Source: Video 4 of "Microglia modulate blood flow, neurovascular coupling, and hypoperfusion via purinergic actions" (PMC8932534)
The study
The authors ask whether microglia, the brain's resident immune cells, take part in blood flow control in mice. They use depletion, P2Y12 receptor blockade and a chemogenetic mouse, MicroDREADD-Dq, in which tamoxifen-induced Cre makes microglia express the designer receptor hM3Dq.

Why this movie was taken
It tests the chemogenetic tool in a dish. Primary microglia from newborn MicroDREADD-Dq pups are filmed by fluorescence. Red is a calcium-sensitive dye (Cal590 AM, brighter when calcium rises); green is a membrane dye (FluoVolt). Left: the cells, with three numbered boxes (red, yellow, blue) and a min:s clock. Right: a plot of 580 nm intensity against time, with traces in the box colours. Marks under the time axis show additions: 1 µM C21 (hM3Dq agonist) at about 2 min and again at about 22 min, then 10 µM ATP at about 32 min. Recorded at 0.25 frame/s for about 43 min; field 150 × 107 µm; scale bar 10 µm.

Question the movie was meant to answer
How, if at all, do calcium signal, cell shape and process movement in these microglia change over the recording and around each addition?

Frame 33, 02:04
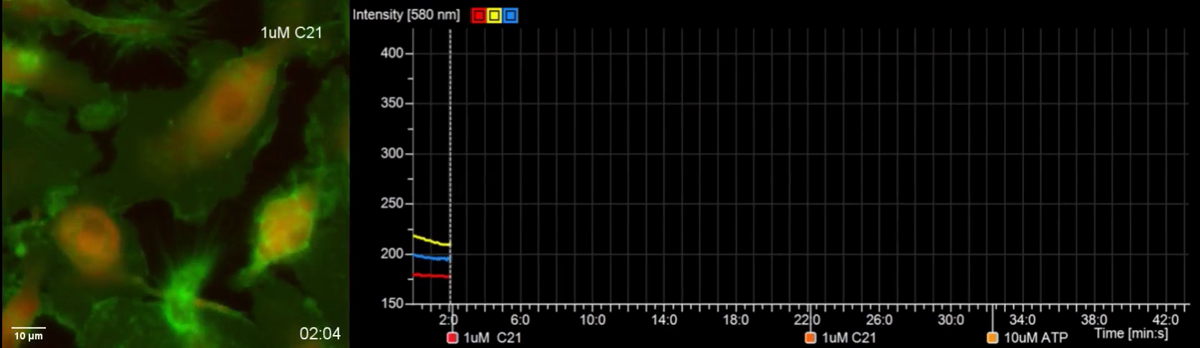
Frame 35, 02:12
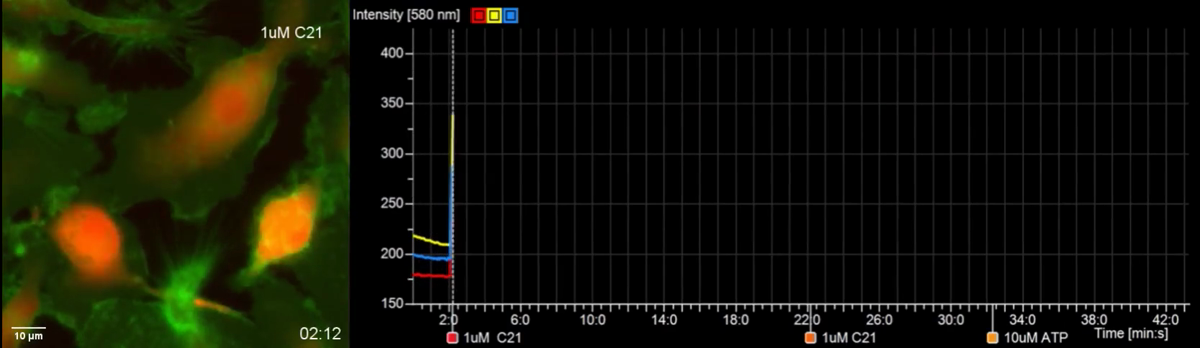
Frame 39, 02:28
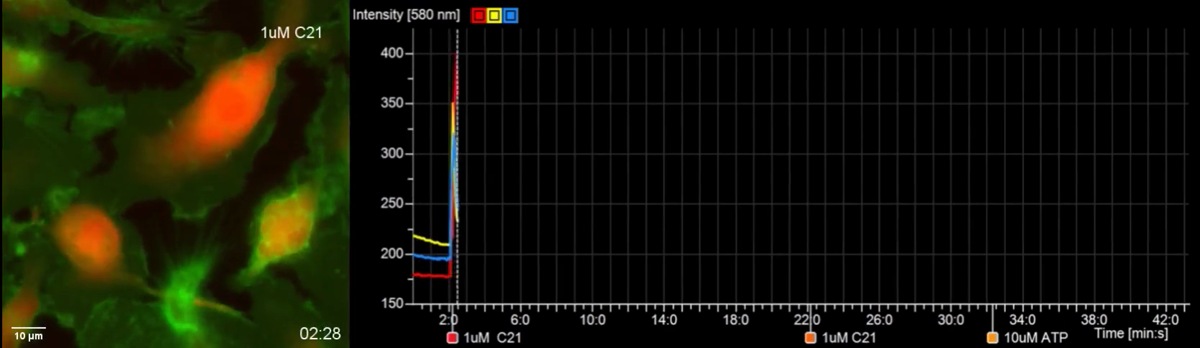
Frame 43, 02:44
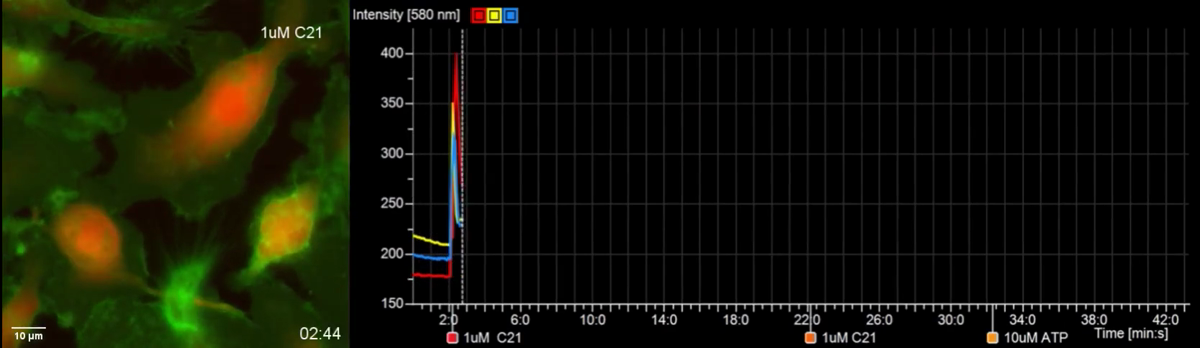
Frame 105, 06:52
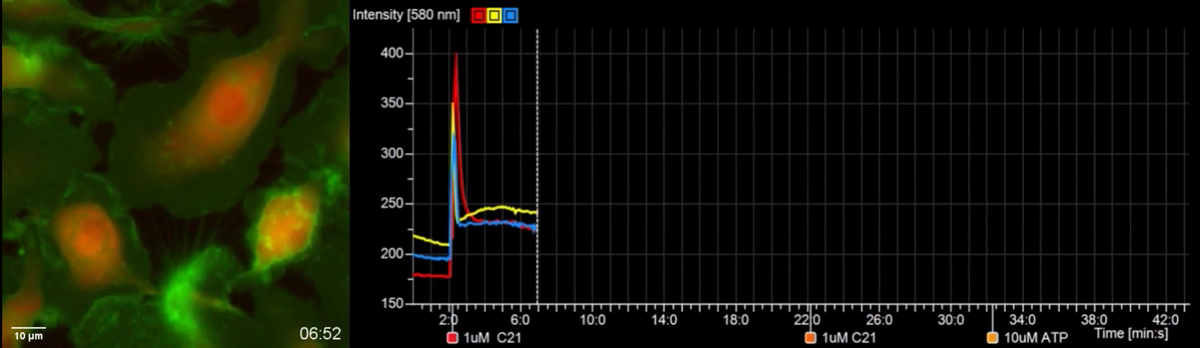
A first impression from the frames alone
The order of responsiveness among the three cells is the same for the second C21 dose and for ATP, and differs from the first dose. Seen: first-dose gains are about 220 (cell 1), 140 (cell 2) and 124 (cell 3). At the second dose they are about 39 (cell 3), at least 35 (cell 1) and a few units (cell 2). At ATP they are about 44 (cell 3), 14 (cell 1) and 7 (cell 2). Cell 3, smallest at first, becomes the best responder to both later stimuli with similar gains, and cell 2 nearly fails to both. Inference: two different receptor systems share one cell-specific limit. That points downstream of hM3Dq, to store filling, PLC, IP3 receptors or dye responsiveness, rather than to hM3Dq desensitisation alone. Caveats: only three cells, raw intensities and no vehicle.

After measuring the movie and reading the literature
Cell ranking across drug doses is not secure
In one dish of microglia, the cell that barely answered a second chemogenetic pulse also answered ATP least (1 of 3 cells), but the other two tie or swap places by the measure used, so the proposed shared limit inside each cell is untested.

The tests that would decide this finding cannot be run on this movie: paired responses in many cells, ATP before C21, store content and dye calibration. The mechanism is therefore untested, and the observation holds only in part.

Microglia carrying hM3Dq received C21 twice, then ATP. The first reader saw the same order of three cells at the second C21 and at ATP, unlike the first dose, and inferred one limit inside each cell.

In the printed plot, gains for cells 1, 2 and 3 are 219, 140 and 122 at the first dose, 39.4, 3.4 and 39.7 at the second, and about 10, 7.5 and 39 at ATP (cell 1's last value is a lower bound). One cell of three, cell 2, is last at both later stimuli in every measure. Its second-C21 change is within noise from 48 unstimulated times, and its ATP change only just above. Chance gives the same last cell one time in three.

The top two are not ordered. At the second dose they tie in the plot, cell 1 leads after normalisation or by area, and cell 3 leads by pixel peak. At ATP cell 3 leads.

I first read the unequal plot ratios of ATP to second C21 (about 0.3, 2 and 1) as evidence against a shared limit. The pixel ratios for cells 1 and 3 are closer, 0.38 and 0.54, although the 8 s sampling clips cell 3's ATP peak. The ratio does not decide, so a shared limit is neither supported nor excluded.

Four unmarked regions give a field control. None of four answers the second C21 above noise; all four answer ATP. ATP arrived and the dye worked in the field. One is also clean at the first dose; the others are near the noise edge. They do not all exceed the marked cells: only the bottom-left cell clearly outdoes cell 3. That they lack hM3Dq is an inference.

The population result is in the paper: smaller responses to repeated C21, and ATP responses reduced in 64 C21-responding cells against 73 negative ones. Its scatters are unpaired, and Table S1 is unrelated. The nearest outside design, PMC3201978, follows sequential agonists in single astrocytes and warns of store emptying and desensitization. What is left is an incomplete ranking of three cells. I put agonist- and cell-specific residues at about 60% and one dominant shared limit at about 20%.

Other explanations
1. One shared downstream limit per cell (stores, PLC, IP3 receptors) dominating both late responses: about 20%. For: cell 2 last twice; similar pixel ratios in cells 1 and 3. Against: tie or swap of cells 1 and 3 at the second dose; unequal plot ratios. Rests of 20 and 10 min in medium listed with 2 mM Ca should allow refilling: inference.
2. Failing dye or health of cell 2: about 10%. For: its baseline falls most (box 165 to 121) and it rounds up. Against: it responded strongly at the first dose. Neighbours' responses do not test cell 2's own dye, so this is not excluded.
3. Different purinergic receptor levels set the ATP order, independently of C21: about 10% as the main cause. No cell met ATP before C21, so untested.
4. Measurement: for the cell 1 against cell 3 order at the second dose, the answer depends on peak, area, normalisation and box. It does not explain cell 2's near failure.
5. Dead ATP or field-wide bleaching: excluded for the field by 4 of 4 unmarked regions answering.

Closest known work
PMC8932534 (opened; source and nearest): same cells, agonists and loss of response, as population data. Left over: only the per-cell order, in three cells.
PMC3201978 (opened at passages): nearest in design outside the source. Cultured astrocytes received ATP, histamine and glutamate for 1 min each, 7 min apart, with parameters plotted per cell (Fig 8). Same: sequential Gq-type stimuli followed in single cells; it warns that store emptying and receptor desensitization may confound later additions. Differs: astrocytes, kinetics as the question, no hM3Dq, no test of whether one late response predicts another in the passages read.
PMC4387530 (opened at passages): cell-to-cell variation in urothelial calcium transients; no second agonist in the passages read.
PMC5083710 (opened at passages): ATP responses and store-operated entry in BV2 microglia; no priming by hM3Dq.
PMC8069983 and PMC13451549 (opened at passages): hM3Dq microglia in vivo; no repeated calcium test in the passages read.
Eight searches returned no paired second-DREADD and ATP test in microglia.

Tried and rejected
First-dose ranking from pixels (clipped). First digitisation stopped on an empty window, redone. Plot ratios as proof against a shared limit: withdrawn, since pixel ratios in cells 1 and 3 are close. 'Neighbours answer ATP more than the marked cells': narrowed. In soma or box peaks, upper left (31) and bottom middle (27) are no larger than cell 3's box (31), and cell 3's plot peak of 39 counts corresponds to about 61 display units by the fitted scale; only the bottom left (84) clearly exceeds it. 'Three neighbours ignore C21 completely': narrowed to one clean at the first dose and four at the second. One-minute area for cell 3 at the second dose is baseline-sensitive. Drift and duplicated frames: no support. Pairing Fig S2 points: impossible. Video 5: no calcium.

